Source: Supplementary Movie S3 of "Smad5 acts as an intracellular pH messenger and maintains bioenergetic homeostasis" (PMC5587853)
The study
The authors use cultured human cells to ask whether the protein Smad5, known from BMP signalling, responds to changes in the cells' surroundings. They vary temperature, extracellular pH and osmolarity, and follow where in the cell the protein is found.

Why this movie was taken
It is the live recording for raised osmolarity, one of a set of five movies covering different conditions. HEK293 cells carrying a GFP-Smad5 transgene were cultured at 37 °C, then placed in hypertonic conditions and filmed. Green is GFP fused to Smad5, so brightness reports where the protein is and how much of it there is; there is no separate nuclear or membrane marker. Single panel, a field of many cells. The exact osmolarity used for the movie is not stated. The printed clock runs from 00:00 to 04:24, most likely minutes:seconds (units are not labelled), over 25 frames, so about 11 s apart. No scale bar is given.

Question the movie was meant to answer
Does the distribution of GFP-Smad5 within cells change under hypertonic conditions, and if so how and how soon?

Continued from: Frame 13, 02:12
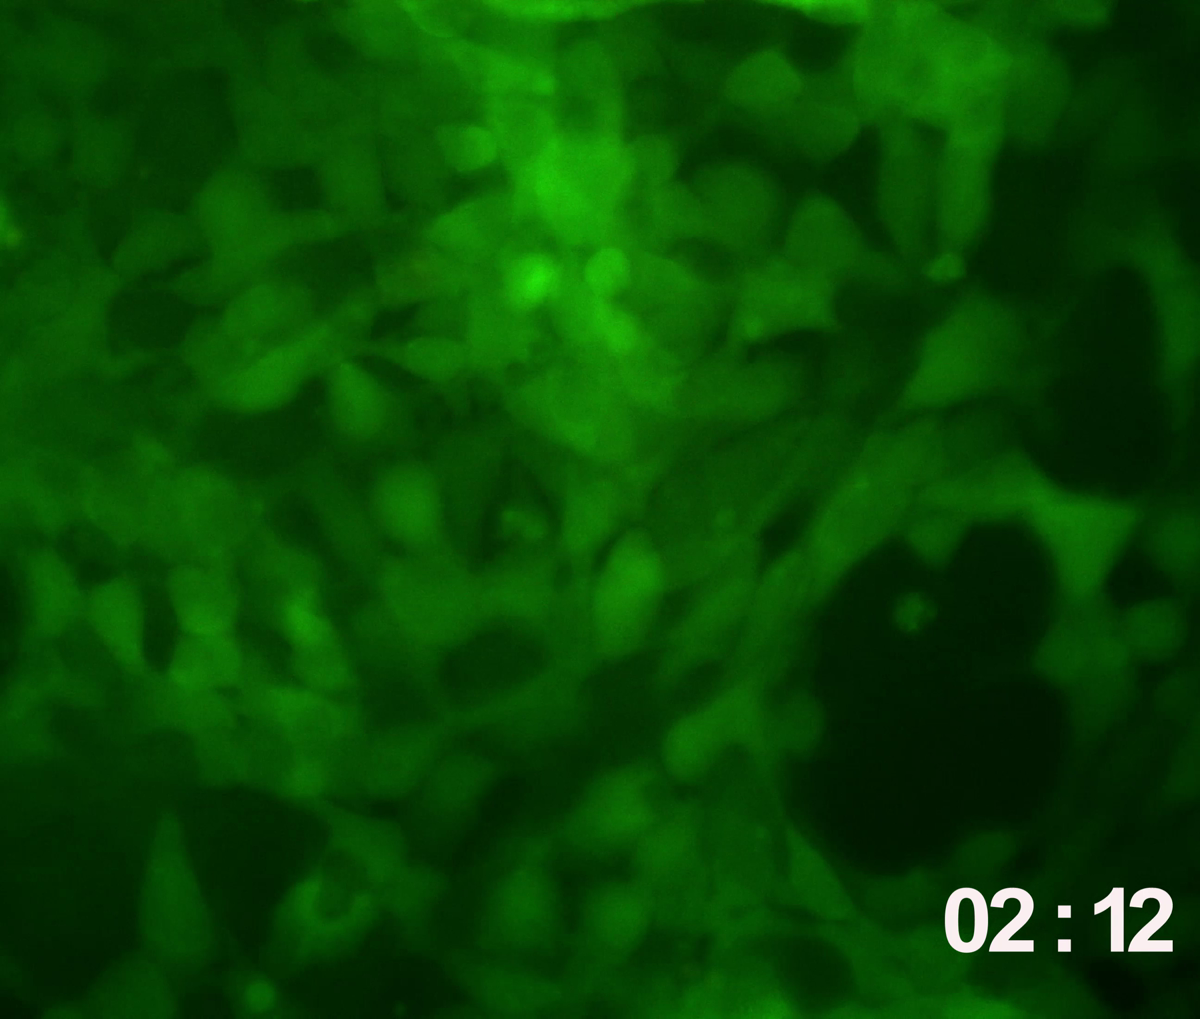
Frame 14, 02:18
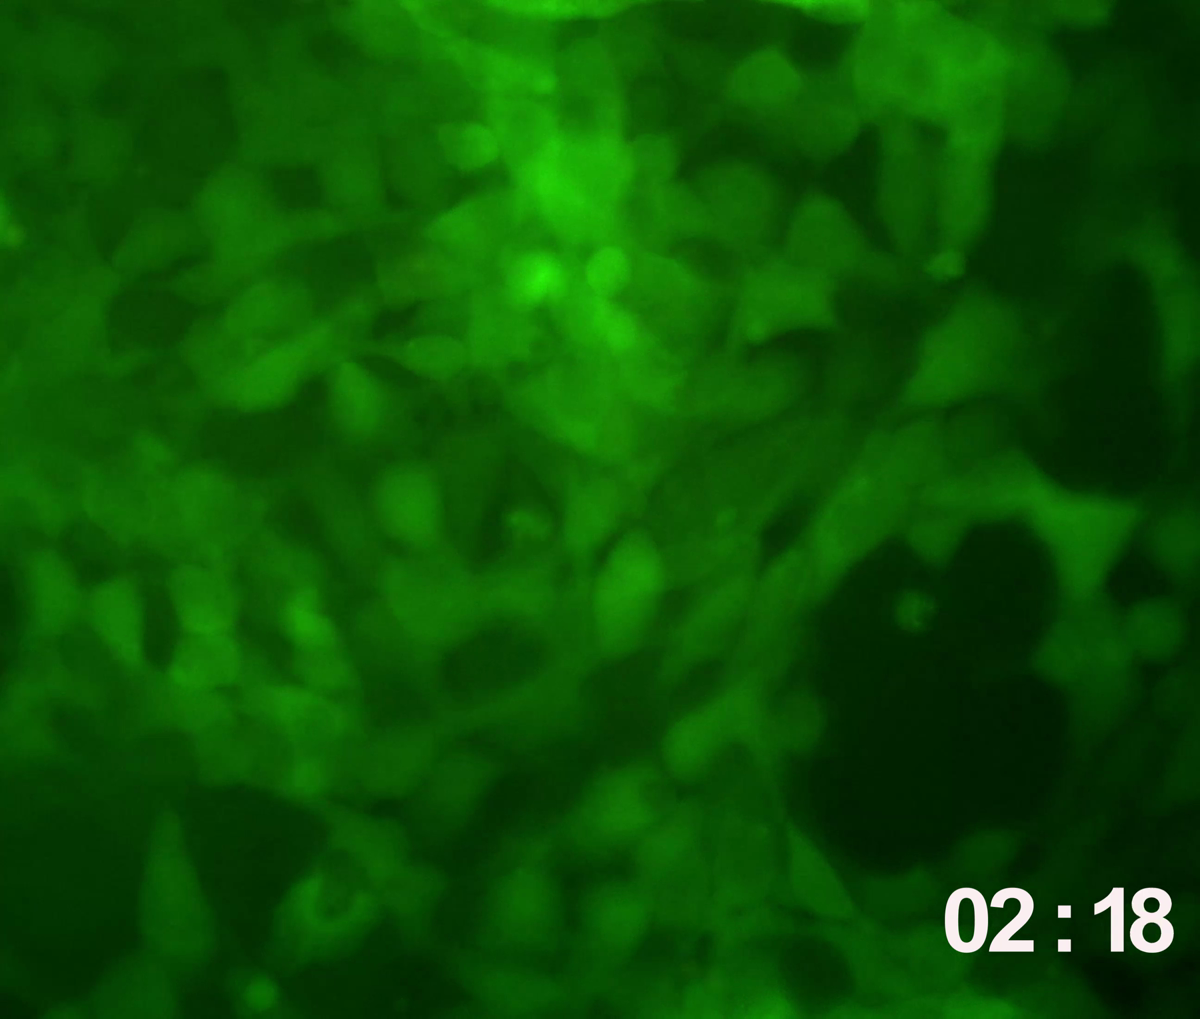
GFP-Smad5 keeps the same distribution over this interval. The few cells with pale, probably nuclear, interiors keep them at about the same depth, 0.86 and 0.92 of their surroundings in the two clearest, while the rest still look filled. The overall brightness rises, in the cell-free gap too, so the pale centres are not simply a product of a dimmer view, and the brightening does not show Smad5 becoming concentrated in shrinking cells. One still step cannot separate a halt in export from a change too small to resolve here. The cells lining the large gap hold every lobe of its rim, and the rounded cells beside it keep their size, so water loss has still not visibly pulled in their edges.

The small body inside that gap keeps its place and its notched outline, and the hooked body between the central cells hardly changes, as expected of loosely tethered fragments. Neither reports on Smad5 transport in the intact cells.

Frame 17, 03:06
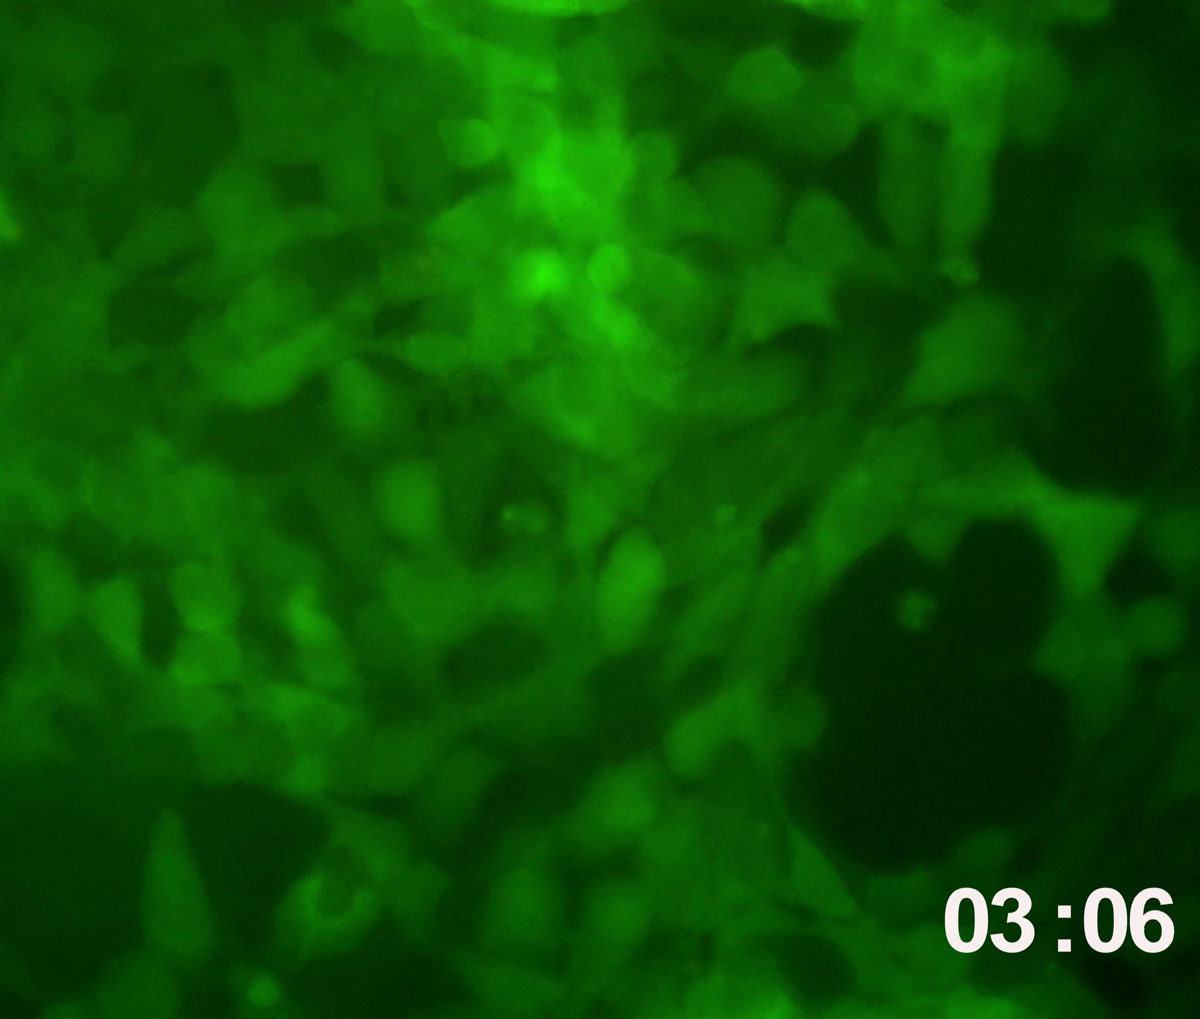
GFP-Smad5 continues to thin out in the rounded, probably nuclear, interiors of a growing subset of cells. The pale centres in the spread sheet and in the cluster above the paired tapered cells deepen slightly, to about 0.89 and 0.84 of their surroundings. In the crowded centre, rounded bodies now look paler while the cytoplasm between them forms brighter seams, and a broad cell at its lower edge has a faint ring around a paler interior. Partial nuclear exit explains this better than focus alone, because interiors that began level with or brighter than their surroundings are now dimmer. Focus drift among overlapping cells could still sharpen the rims, and many cells remain filled.

The oval central cell is one of these. The dark border along one side of it was already there at the start, so it is no new sign of shrinkage. The cells lining the large gap keep its lobed rim, so their anchored edges still show no retraction. The hooked body between the central cells now appears as two joined lobes, and the one at the paired cells' tip has moved slightly away from them. Both fit loosely held fragments turning.

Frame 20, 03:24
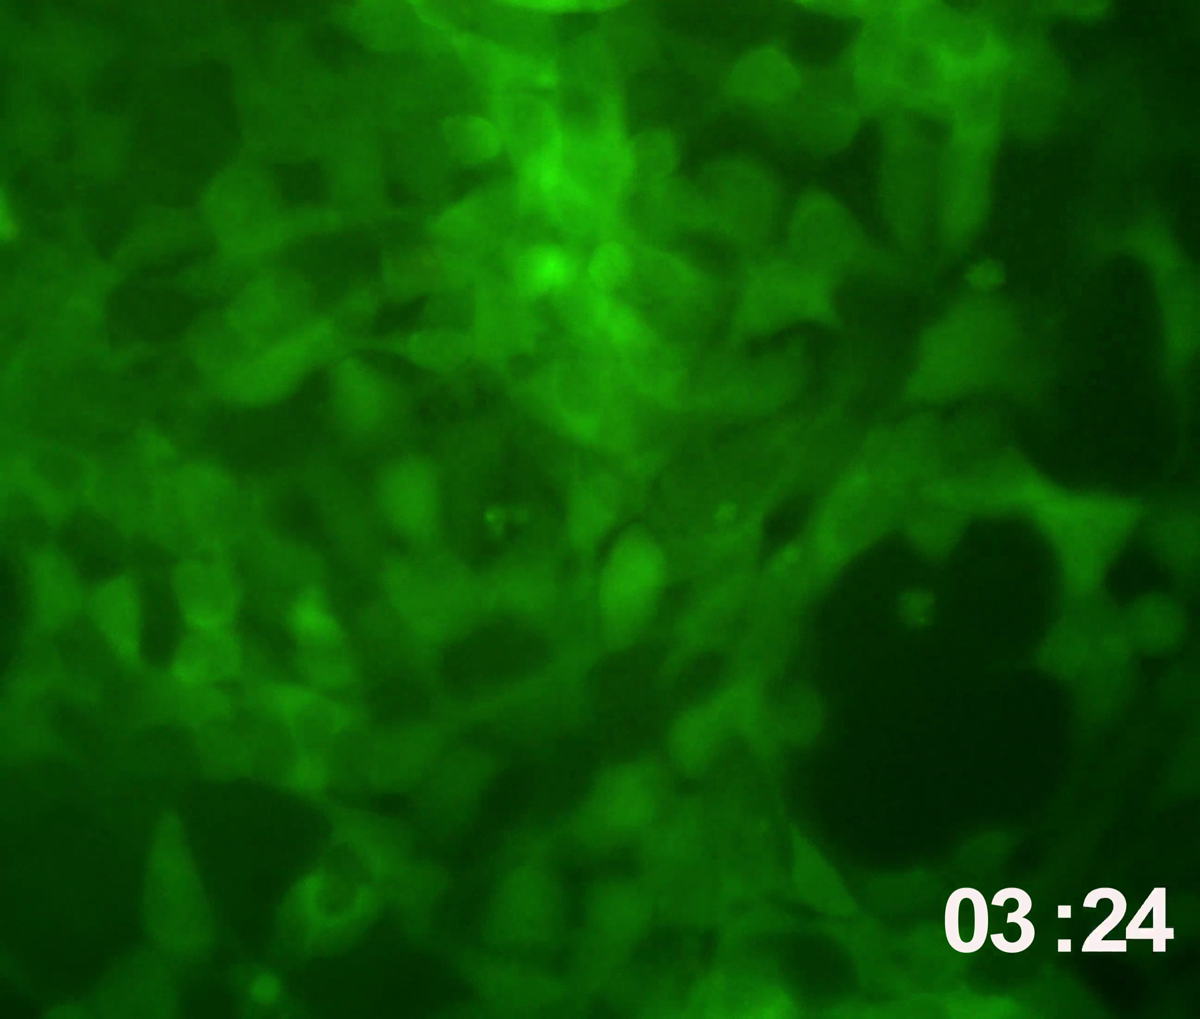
The pale interiors persist and spread to more cells, so GFP-Smad5 is probably still leaving the nucleus in part of the population. A rounded cell in the upper left, whose centre was bright at the start, now shows a rim around a flatter interior, and the pale centre in the cluster above the paired tapered cells deepens from about 0.84 to 0.81 of its surroundings. The rings stay visible although the view is no sharper than at 03:06, which argues against a passing focus change as the whole explanation, though slow focus drift could contribute. Many cells, including the oval central one, still hold Smad5 throughout, so the response is uneven.

The cells lining the large gap hold its lobed rim, so their anchored edges have still not retracted. The small body beside the paired cells has moved further from their tip, and the two-lobed one between the central cells has become an irregular cluster. Both still fit loosely held fragments drifting or turning, and neither reports on Smad5 import or export in intact cells.

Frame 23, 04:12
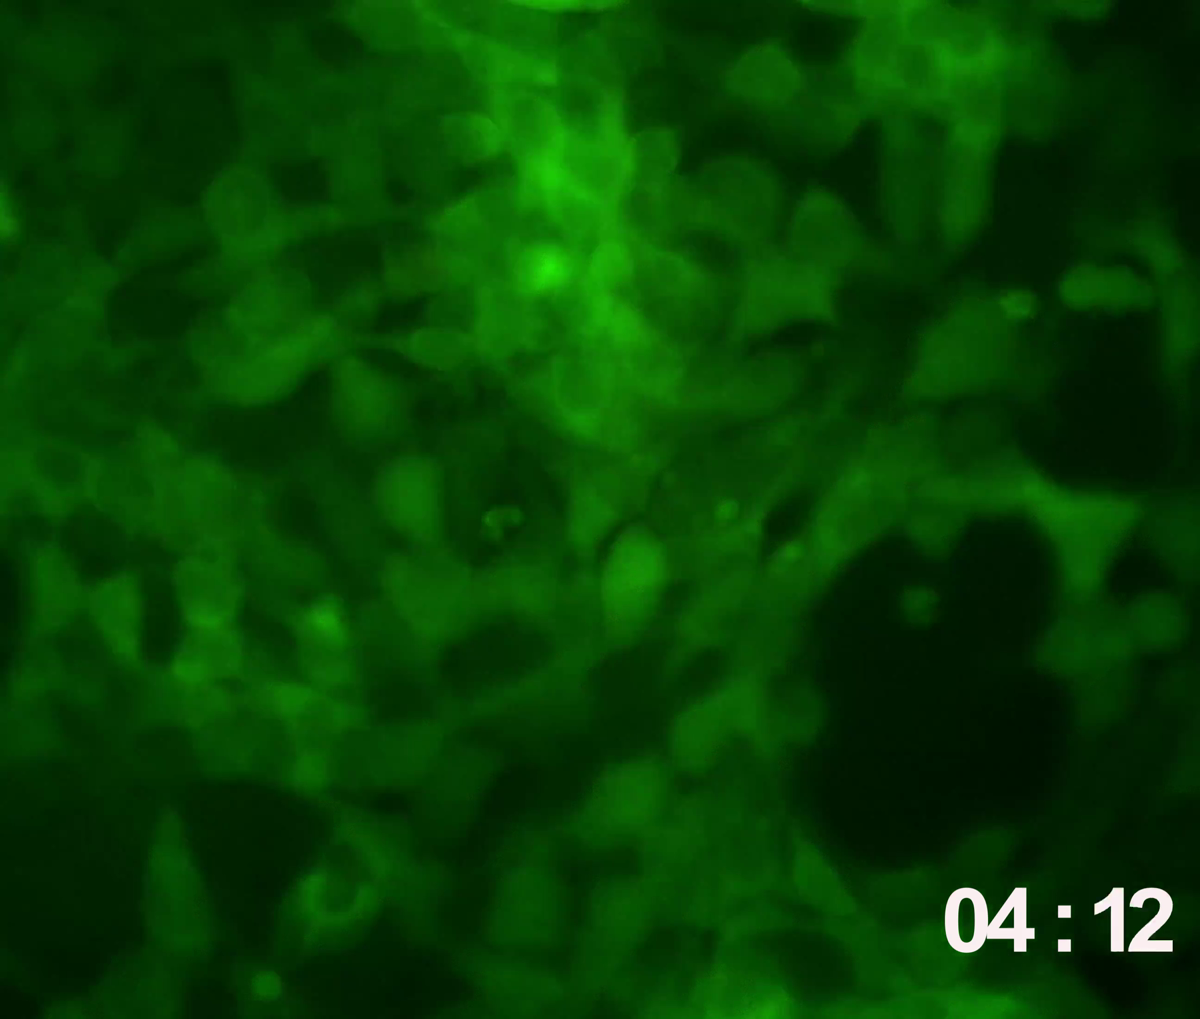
More cells now show rounded, probably nuclear, interiors paler than their rims, in the crowded centre, the upper left and the cluster above the paired tapered cells. This extends the earlier trend: the rounded cell in the upper left has gone from a bright centre to a ring, and a large rounded cell near the cluster has fallen from about 1.3 times its surroundings at the start to level with them. Partial exit of Smad5, through faster export, weaker import or weaker retention, fits best. The overall dimming at 04:12 also darkens the gaps, so it is not Smad5 loss, but less haze exaggerates the rims in this frame. Without a nuclear marker the compartment stays inferred, and several cells remain filled.

A lobed, elongated body appears between 04:00 and 04:06 at the top of the upper gap, then holds its place. This is too abrupt for attached cells growing or spreading there, so it is probably a detached cell or small clump that settled. The paired cells' small body drifts farther from their tip, which also fits loose material. Cells lining the large gap keep its lobed rim, so retraction is still not visible.

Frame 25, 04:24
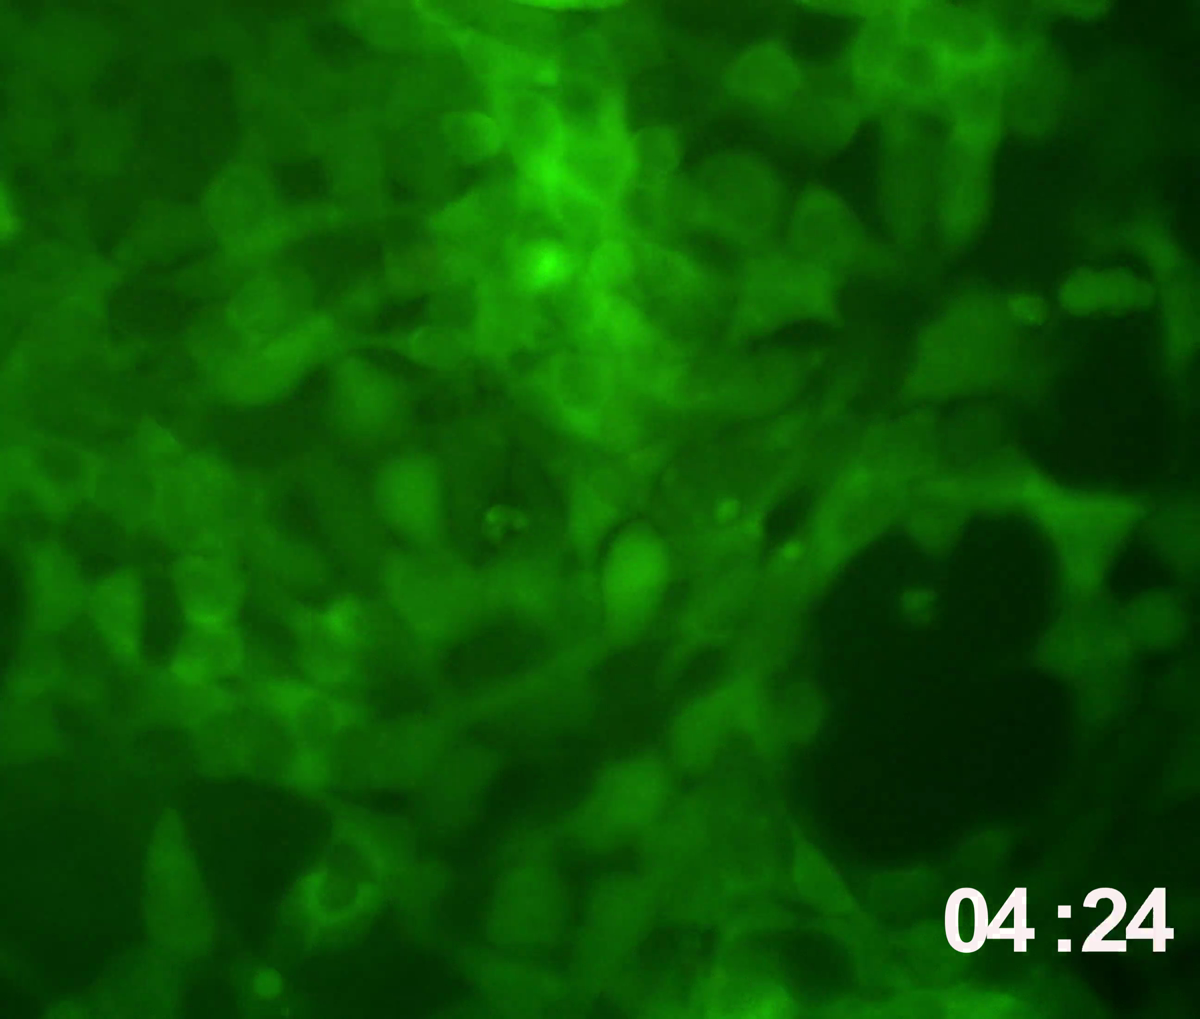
The depletion of GFP-Smad5 from rounded, probably nuclear, interiors holds to the end, in the crowded centre, the upper left, the spread sheet and the cluster above the paired tapered cells. In the clearest cells the interior stays near 0.8 to 0.9 of its surroundings even as the view brightens in cells and gaps alike, so it is not a product of the dim frame before. Many cells, including the oval central one, still show filled bodies, so relocation is partial and uneven. One possible route is a rise in cell pH. Shrinkage activates Na⁺/H⁺ exchange, which removes acid, in amphibian red cells (PMC3247252), and in HEK293FT cells Smad5 sits mostly in the cytosol when the medium is alkaline, largely independently of BMP receptor activity (PMC12494554). The movie measures neither pH nor export.

The cells lining the large gap keep its lobed rim, giving no sign of retraction. The settled body at the upper gap keeps its lobes, fitting a small clump or a blebbing cell, and the small body drifts toward it.

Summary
Smad5 is a BMP-pathway protein, and Smads in other work shuttle between cytoplasm and nucleus, so a change in import, export or retention shifts the balance. Hypertonic medium draws out water, and shrinkage can activate Na⁺/H⁺ exchange, as in amphibian red cells (PMC3247252). In HEK293FT cells Smad5 moves to the cytosol as the medium and cytosol become alkaline (PMC12494554). At 00:00 GFP-Smad5 fills most cells, and many have brighter rounded areas, probably nuclei. A few cells develop pale interiors by 02:00–02:12. More join at 03:06–03:24, and the pattern is widespread and persistent at 04:12–04:24. The change builds slowly, without a reversal, through several swings in overall brightness. Cells around the large gap keep its lobed border throughout, so water loss has not visibly retracted their edges. The clock is playback timecode, so real rates are unknown.

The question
The movie supports a shift of GFP-Smad5 out of the rounded, probably nuclear, areas toward the cytoplasm. Of 68 rounded areas brightest at the start, about four in five lose contrast with their surroundings, and in some cells the interior ends at 0.8–0.9 of them. I saw no population-wide nuclear accumulation. Companion recordings of these cells in cold or basic medium change the same way by the same measure, while acidic and hypotonic ones mostly go the opposite way, so bleaching or measurement bias is unlikely to be the whole cause. Focus drift, overlapping cells and the missing nuclear marker still limit how far each cell can be read, and there is no isotonic control. How soon is unresolved: the first pale interiors are clear about halfway through the recording, but neither the real frame interval nor the moment of medium change is known. The movie does not show whether export speeds up, import slows or retention weakens.

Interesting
Cells differ in response: at 04:24 the oval central cell stays filled while others show pale interiors. Cell-cycle stage, Smad5 level, cell height or local pH could set this. I am moderately sure of the difference, unsure of its cause. Confocal imaging with a nuclear marker and a pH sensor in the same cells would test it.

One cell near the lower left has a dark centre ringed by GFP-Smad5 from the start, and the ring is more distinct at 04:24. It could be a vacuole, an engulfed body or a nucleus already low in Smad5. I am sure of the ring, not its identity; DNA and membrane dyes would settle it.

Loose bodies keep arriving: one drifts onto an elongated cell after 01:00, one enters the space between the central cells at about 01:12, and a lobed one reaches the upper gap between 04:00 and 04:06. They may be dying cells or fragments, but the small body in the large gap is there at 00:00, so stress need not have caused them. My confidence is low; annexin V or caspase reporters with an isotonic control would help.

